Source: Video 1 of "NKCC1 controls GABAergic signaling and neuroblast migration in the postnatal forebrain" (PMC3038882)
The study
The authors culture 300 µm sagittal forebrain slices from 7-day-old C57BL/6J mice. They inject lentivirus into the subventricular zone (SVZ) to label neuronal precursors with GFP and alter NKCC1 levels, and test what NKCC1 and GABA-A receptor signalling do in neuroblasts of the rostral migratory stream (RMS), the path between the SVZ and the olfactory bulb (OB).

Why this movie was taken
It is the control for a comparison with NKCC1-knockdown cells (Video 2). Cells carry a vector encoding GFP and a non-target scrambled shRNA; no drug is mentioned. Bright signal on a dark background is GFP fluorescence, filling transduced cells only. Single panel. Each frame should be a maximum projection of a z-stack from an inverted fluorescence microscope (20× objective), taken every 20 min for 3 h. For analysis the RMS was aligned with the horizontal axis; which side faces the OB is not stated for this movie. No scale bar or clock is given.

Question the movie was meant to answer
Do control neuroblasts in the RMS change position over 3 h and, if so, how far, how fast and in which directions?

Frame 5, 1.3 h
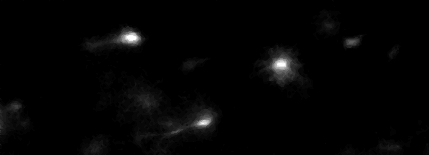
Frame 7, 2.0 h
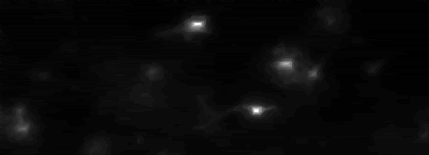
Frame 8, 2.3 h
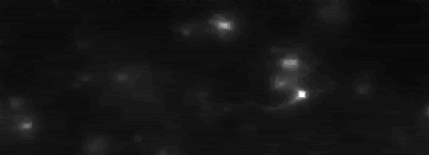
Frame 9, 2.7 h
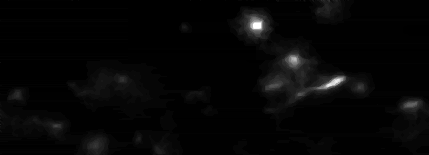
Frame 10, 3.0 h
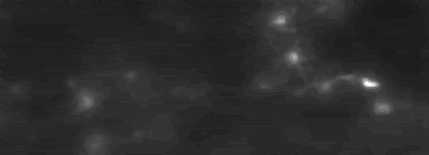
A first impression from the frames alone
The trailing process keeps a bead where the soma last sat, and a second bead may follow. Seen: at 2.3 h the compact soma occupies one spot. At 2.7 h the soma has moved about two and a half soma lengths on, and a small swelling lies on the process at almost the same spot. At 3.0 h a faint trace remains there, and a larger round body lies further forward on the process, near the 2.7 h soma site. The notes record similar residues at 0.3 and 1.3 h. Inference: each soma jump may leave cytoplasm, an organelle cluster or an adhesion site behind, giving a beaded record of earlier stops. A rear that simply retracts after each jump would not predict beads fixed in the tissue. The larger 3.0 h body could instead be the dim oncoming cell overlapping the process.

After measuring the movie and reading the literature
Spot on a neuron's tail, cause unclear
In three of nine steps of one young migrating neuron a bright spot sits on its tail where its cell body was 20 minutes before, but this is only weakly, and not reliably, more than chance, and the larger 'second bead' is most likely an oncoming cell passing by.

The tests that would decide this claim, faster frames in depth with nuclear and adhesion labels, cannot be run on ten projected frames at 20 min. The one that could be run, whether beads sit at earlier soma sites more than chance, does not clearly support it.

A neuroblast of the rostral migratory stream moves its cell body in jumps and then draws in its rear. The first reader proposed that a bead stays where the body had stopped. In one cell, 3 of 9 steps show this and 6 do not. At 2.7 h a clear bead lies at (299,94), 2 px from the soma site at 2.3 h. At 3.0 h only a weak spot remains. The same cell shows matches at 0.3 h and 1.3 h. Drift and compression ghosts do not explain them.

The 'second bead' at 3.0 h is most likely a cell. Two dim cells come from the right at 2.7 h, and two bodies of similar brightness are about 30 px further left at 3.0 h. It also lies 11 px from the last soma site. The first reader named this alternative.

For chance, I repeated the test over 16 detector settings. In the six that find all three visible beads, the slim cell gives 3 of 9 against 0.8-2.1 expected, p 0.03-0.35, uncorrected and on the cell that suggested the idea. Both movies pooled give 4-6 of 20 against 2.4-4.5, p 0.14-0.31. Video 2, the knockdown, shows no excess, 1-2 of 6 against 1.1-1.8. There is a lean in the control movie, not a result.

I first preferred an overlap: a faint process from the round cell runs towards the 2.7 h bead. The added test went against that as a full account. The faint process rises only 7-14 above its flanks, and the bead about 25-28 above the process in front. I now put ordinary uneven calibre at about 45%, a true residue at 30% and overlap at 20%. Which of these it is remains inference.

Beaded processes are ordinary in these cells. The authors' fixed neuroblasts show several swellings on one process in both control and knockdown (Fig. S4), and Fig. 5A shows one. The text read and Figs 3-4 treat only speed and displacement.

The nearest paper opened, PMC3062553, already describes transient bulbs of membrane and cytosol at the rear of normal migrating neurons of this lineage, which usually resolve quickly. Migrasomes are a related known case in other cells (PMC9786993). What is left as new is a map of beads onto earlier stops, and this movie does not establish it.

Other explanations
(1) True residue or adhesion-held bulb at the old soma site, about 30% for f9. For: the three 2 px matches; weak spot persisting in f10; the f2 bead has no side branch near it. Against: 6 of 9 steps leave none, no repeat in Video 2, depends on detector, crossing object at f9.
(2) Process of the round cell lying over or touching the slim cell's process at f9, about 20%. For: a faint ridge runs from the round cell at x 300-303 towards the bead. Against, from the added test: the ridge stands only 7-14 (10-20) above its flanks while the bead exceeds the process in front by about 25-28, so overlap gives at most part of it; it is absent from the 7 px ring and does not continue below the bead; not resolved in f8; in f10 it meets the process nearer x 305-308. The first version of this report ranked this first; the test lowered it. The f5 bead has a neighbouring blob at (170,124), the f2 bead none.
(3) Codec or camera ghost, under 5%. Against: old sites of other bright moving cells are empty, e.g. upper cell f5-f6, f8-f9; cell A f4-f5. Upper cell f4-f5 does show signal at its old site (24 against 8), which lies on its own tail.
(4) Drift or splicing, under 2% (cells move in opposite directions).
(5) Transported varicosity: cannot be tested at 20 min; fixity test mixed.

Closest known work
Nearest: PMC3062553 (passages read). It states that bulbs of membrane and cytosol at the cell rear are seen transiently in normal migrating SVZa cells and usually resolve quickly; with dynamin blocked more cells keep tails, and adhesion proteins move to the rear. Same: lineage, cytoplasm held at the rear, adhesion release. Differs: cultured cells, few normal cells keep a trailing process, no map of beads onto earlier soma stops. Left as new: only that map, which is not established here.
PMC9786993 (passages read): migrasomes, swellings of 0.5-3 um on retraction fibres behind migrating cells, receive cytosol, integrin predicts the site. Differs: not neuroblasts, much thinner fibres.
PMC7642122 (passages read): swellings defined in the leading process; centrosome and cilium in the trailing process under JNK block.
PMC7838331 (passages read): review; trailing process retracts after nuclear movement.
PMC4324876 (searched within): no match for trailing, bead or swelling.
Other papers in checks: titles and openings only.

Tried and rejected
Codec or camera ghost and drift: rejected. Overlap with the round cell's process: tested by ridge and ring profiles, too weak to explain the whole f9 bead, so demoted. Chance test: first two runs had opposite faults (a check counted zigzag peaks in f9; a check missed the visible f2 bead), so it was repeated over 16 settings, with recovery of the three visible beads as positive control. Fixity: mixed. Bead size by half-height area failed because the region merged with the soma. Needed but impossible here: frames every 1-2 min, z-stacks, nuclear, membrane and adhesion labels, more cells. No micrometre scale used.

